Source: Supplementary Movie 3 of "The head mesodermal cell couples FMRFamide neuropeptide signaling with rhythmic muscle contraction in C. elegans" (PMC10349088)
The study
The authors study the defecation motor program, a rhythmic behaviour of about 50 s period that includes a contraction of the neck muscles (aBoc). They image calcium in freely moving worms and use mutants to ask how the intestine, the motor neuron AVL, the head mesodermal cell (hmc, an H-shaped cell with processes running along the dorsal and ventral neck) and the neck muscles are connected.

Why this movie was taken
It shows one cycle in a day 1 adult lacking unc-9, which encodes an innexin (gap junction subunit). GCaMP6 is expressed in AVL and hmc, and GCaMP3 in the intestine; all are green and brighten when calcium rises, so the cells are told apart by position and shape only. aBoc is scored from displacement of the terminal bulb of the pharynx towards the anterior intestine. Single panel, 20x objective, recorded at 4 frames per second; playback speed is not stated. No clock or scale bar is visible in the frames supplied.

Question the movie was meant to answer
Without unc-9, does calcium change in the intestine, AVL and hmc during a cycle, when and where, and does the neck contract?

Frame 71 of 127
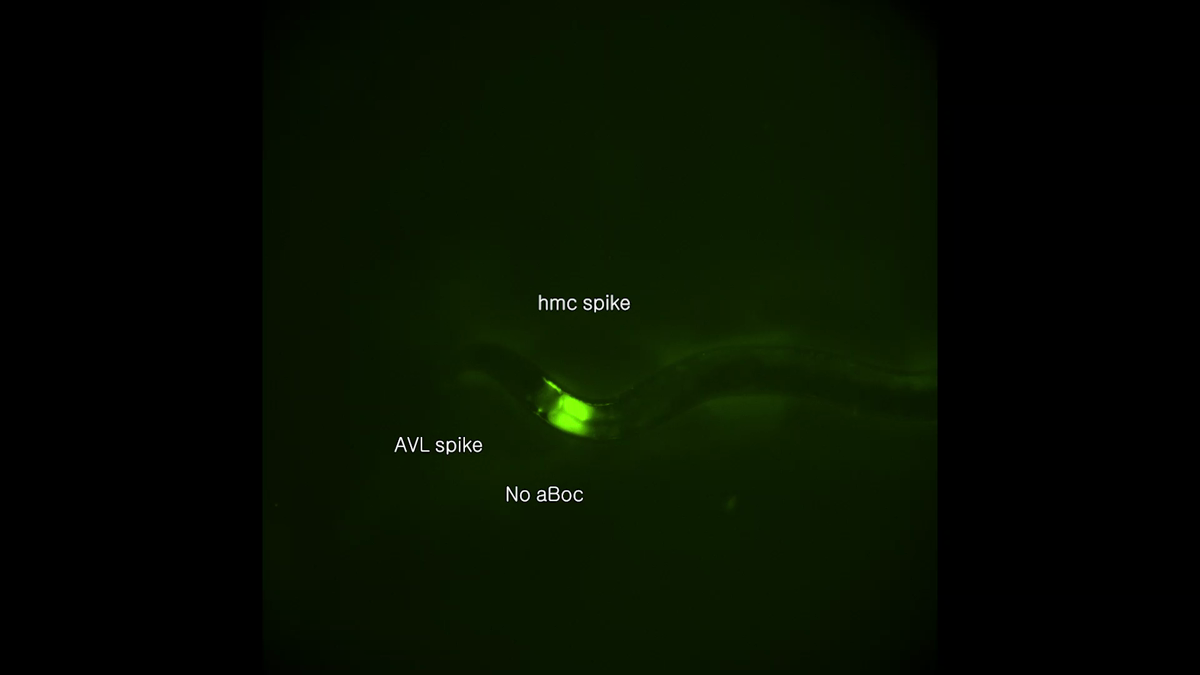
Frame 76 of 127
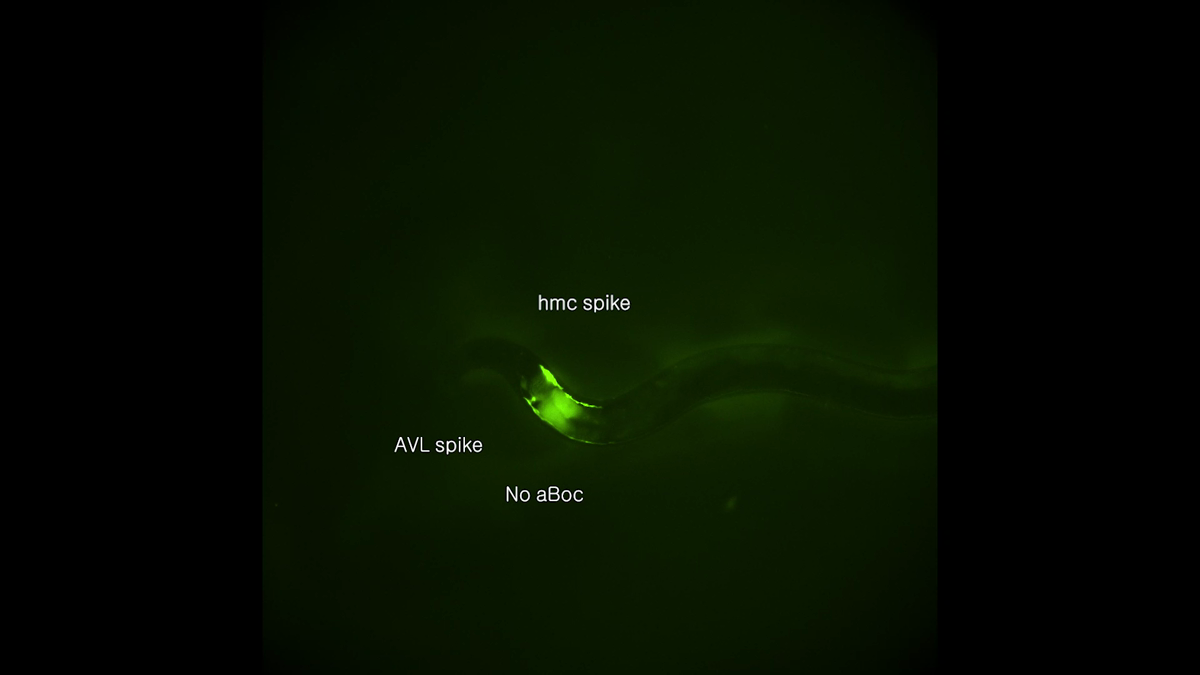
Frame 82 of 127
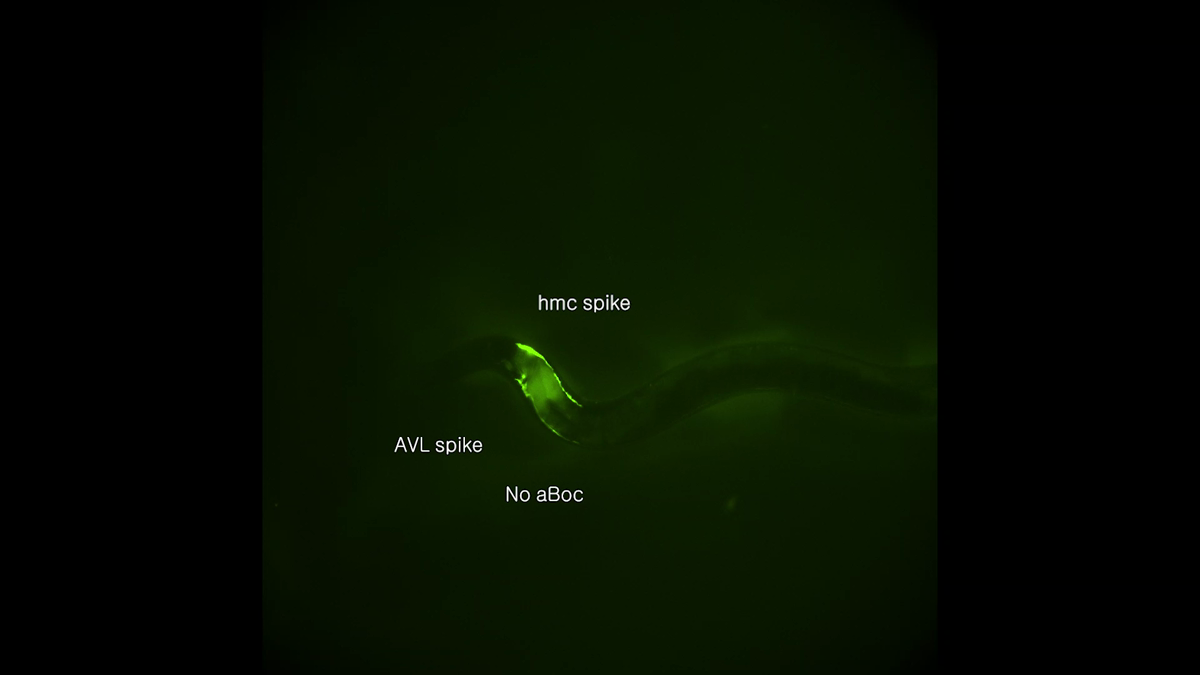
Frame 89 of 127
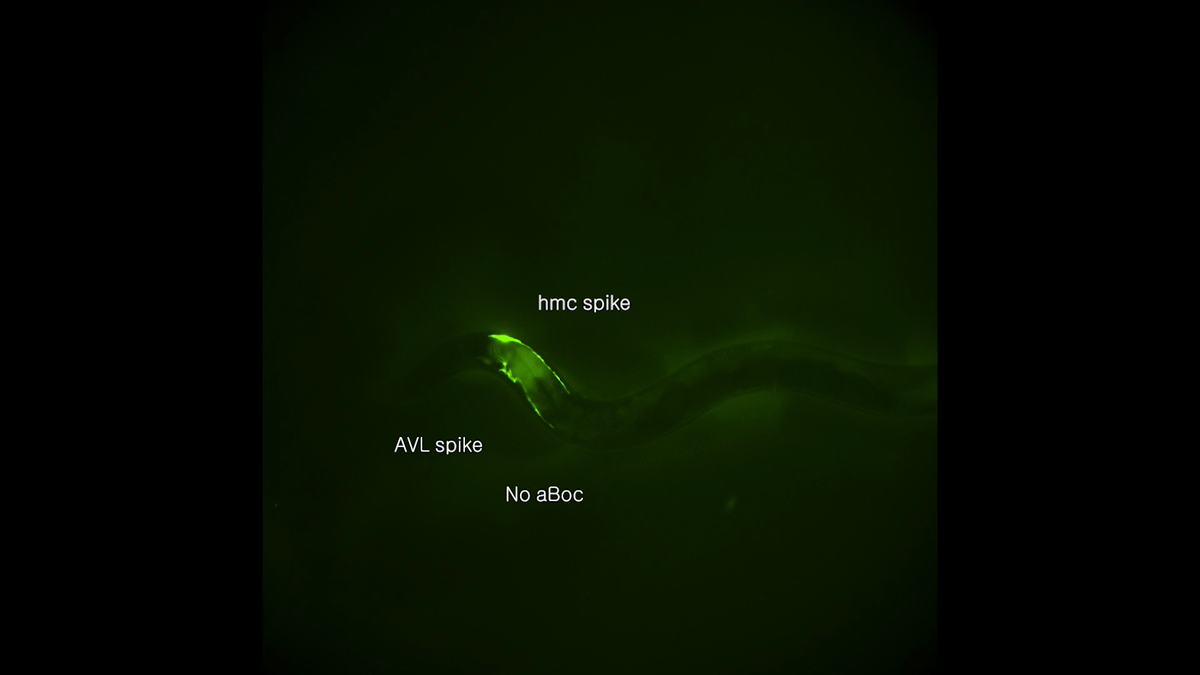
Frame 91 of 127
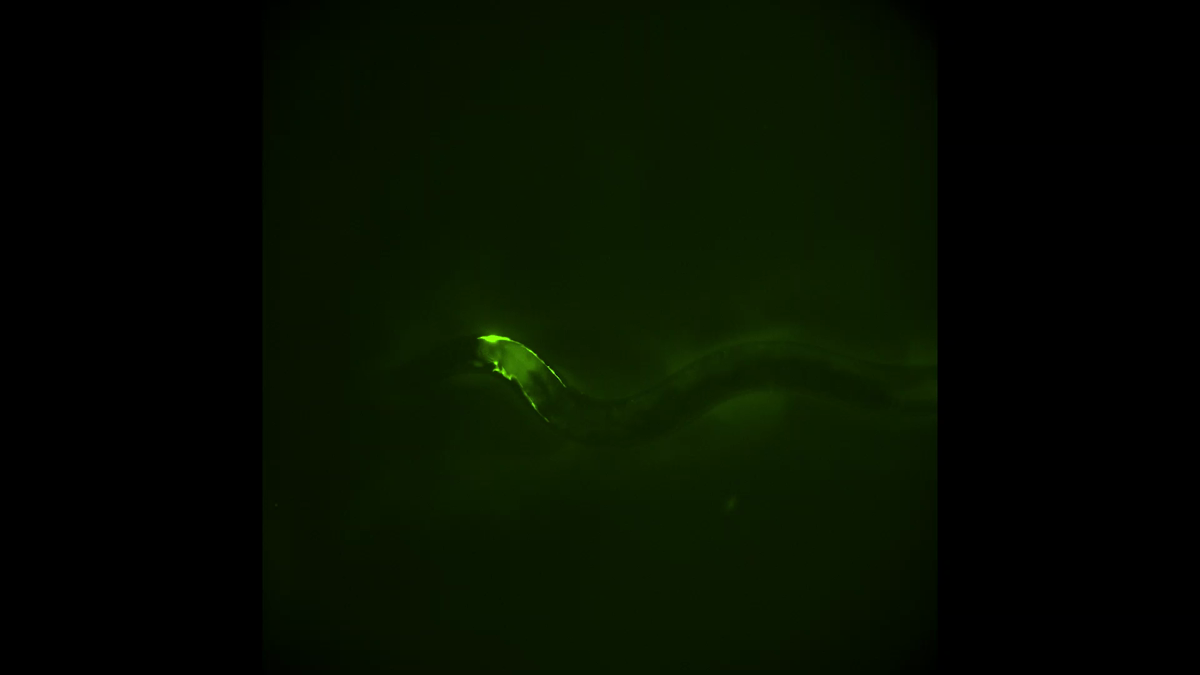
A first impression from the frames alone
Hmc fires strongly and stays on, yet the same neck bends without an aBoc. The frames show GCaMP6 filling the hmc body and both long lines from frame 71 and staying high to the end, while the hmc body and gut move together with no abrupt closing of the bulb-to-gut gap. The neck bends during the same period, so body-wall muscle there can probably still shorten. It is inferred that loss of UNC-9 breaks a step after hmc activation, and that even a long hmc signal cannot bypass it. The long signal itself is also seen in the wild-type movie according to the earlier summary, so the mismatch with contraction matters more than the duration.

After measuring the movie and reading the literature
Neck cell fires, neck contraction often fails without unc-9
In one filmed cycle of a worm lacking the gap-junction protein UNC-9, the neck cell hmc switches on strongly and stays bright while the neck bends, but the authors score no neck contraction, a mismatch that the source paper already reports and explains.

The first reader saw hmc, an H-shaped cell along the neck, light up and stay lit in an unc-9 worm while the neck bends without an aBoc contraction. The biology is already in the source paper, and one part of the observation is weaker in the pixels than it looks.

The weak part comes first. I could not show independently that the contraction is absent. Gut-front shape did not separate known cases. Distances from hmc and AVL to the rear of the first gut ring shorten together over frames 71-80, which speaks against a complete lack of displacement; the same test does not recognise the wild-type aBoc cleanly, and its size depends on the edge rule. By eye, the wild-type bulb sits in a crescent-shaped gut front and the unc-9 one does not. I rely on the authors' label, and put a small or partial contraction at about 30%.

The hmc signal is sound in this one unc-9 cycle. The cell body reads about 65 until frame 69 and about 185 by frame 73, and both processes light up. The frpr-17 movie shows no such rise. The signal is still bright about 6 s later, but up to half the cell-body pixels are clipped, as in wild type. In the paper, wild-type hmc calcium also outlasts the contraction, so duration is not a mutant feature. The neck bends strongly meanwhile; that its muscle can shorten is inferred.

That UNC-9 acts after hmc activation is well supported by the paper, not by this movie. hmc spikes in about 26 of 27 unc-9 cycles with ordinary amplitude and decay; unc-9 restored in hmc rescues and in muscle does not. This answers one of the reader's proposed tests. The stronger claim, that a long hmc signal cannot bypass the loss, must be narrowed: about 44% of imaged unc-9 cycles had a full aBoc and only about 30% had none (Fig. 4f). The movie shows the minority outcome. The paper attributes aBocs that occur without hmc activity to another AVL peptide.

Still untested are neck-muscle calcium in unc-9, current between hmc and muscle, and whether UNC-9 works here as a channel. The Discussion already notes that hmc does not itself contract and that neck muscle serves locomotion separately. What is left as new is one worm's bending during the hmc signal, plus an undiscussed rise-time difference in Fig. 4e that the unc-54 data argue against. Interest is low.

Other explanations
1. A small or partial aBoc happened in this movie (about 30%). For: hmc and AVL both approach the gut rear edge over frames 71-80, the dimple is lost by 67, and 7 or so of 27 unc-9 cycles are partial. Against: no bulb-filled crescent, authors' score from originals, edge-rule dependence, bending. It would not change the paper's population result.
2. Neck muscle itself poorly coupled in unc-9 (about 10%). For: UNC-9 is one of six innexins coupling body-wall muscle (PMC3793928). Against: muscle unc-9 does not rescue, hmc unc-9 does; the neck bends.
3. UNC-9 acts in hmc without a channel (about 10%). For: a channel-independent role in GABA neurons (PMC9665852, abstract only). Not tested in hmc.
4. hmc brightness prolonged by loss of unc-9 (under 5%). Against: wild type equally clipped (52-60% of circle pixels at frames 94-103); half-decay n.s. in Fig. 4e.
5. Movement or focus mimics the hmc rise (under 3%). Against: abrupt, absent in frpr-17, mCherry control flat (Fig. S3a).

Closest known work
PMC10349088 (opened, source): same observation and same interpretation, with population data and cell-specific rescue. Left as new: only the remark that this one worm bends its neck during the hmc signal, which the Discussion covers in general.
PMC3793928 (opened): UNC-9 among six innexins coupling body-wall muscle; same protein and muscle, but not hmc or defecation.
PMC9120479 (opened, passages): AVL/DVB firing with aBoc timing; no hmc or unc-9 passage returned.
PMC12377808 (opened): hmc fate; no match for aBoc, unc-9 or defecation.
PMC9665852 and PMC2694797 (abstracts only): UNC-9 without channel function in GABA neurons; UNC-7/UNC-9 coupling in locomotion.

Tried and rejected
Cup depth as an aBoc score: fails, wild type is deep beforehand and frpr-17 overlaps. hmc/AVL-to-gut distance: shortens in unc-9 over 71-80, against the finding, but also fails to mark the wild-type aBoc in AVL and depends on edge rule, gut dimming, hand landmarks and bending. hmc duration as a mutant effect: rejected, wild type is alike and both are clipped. hmc amplitude or decay from this movie: rejected, saturated.

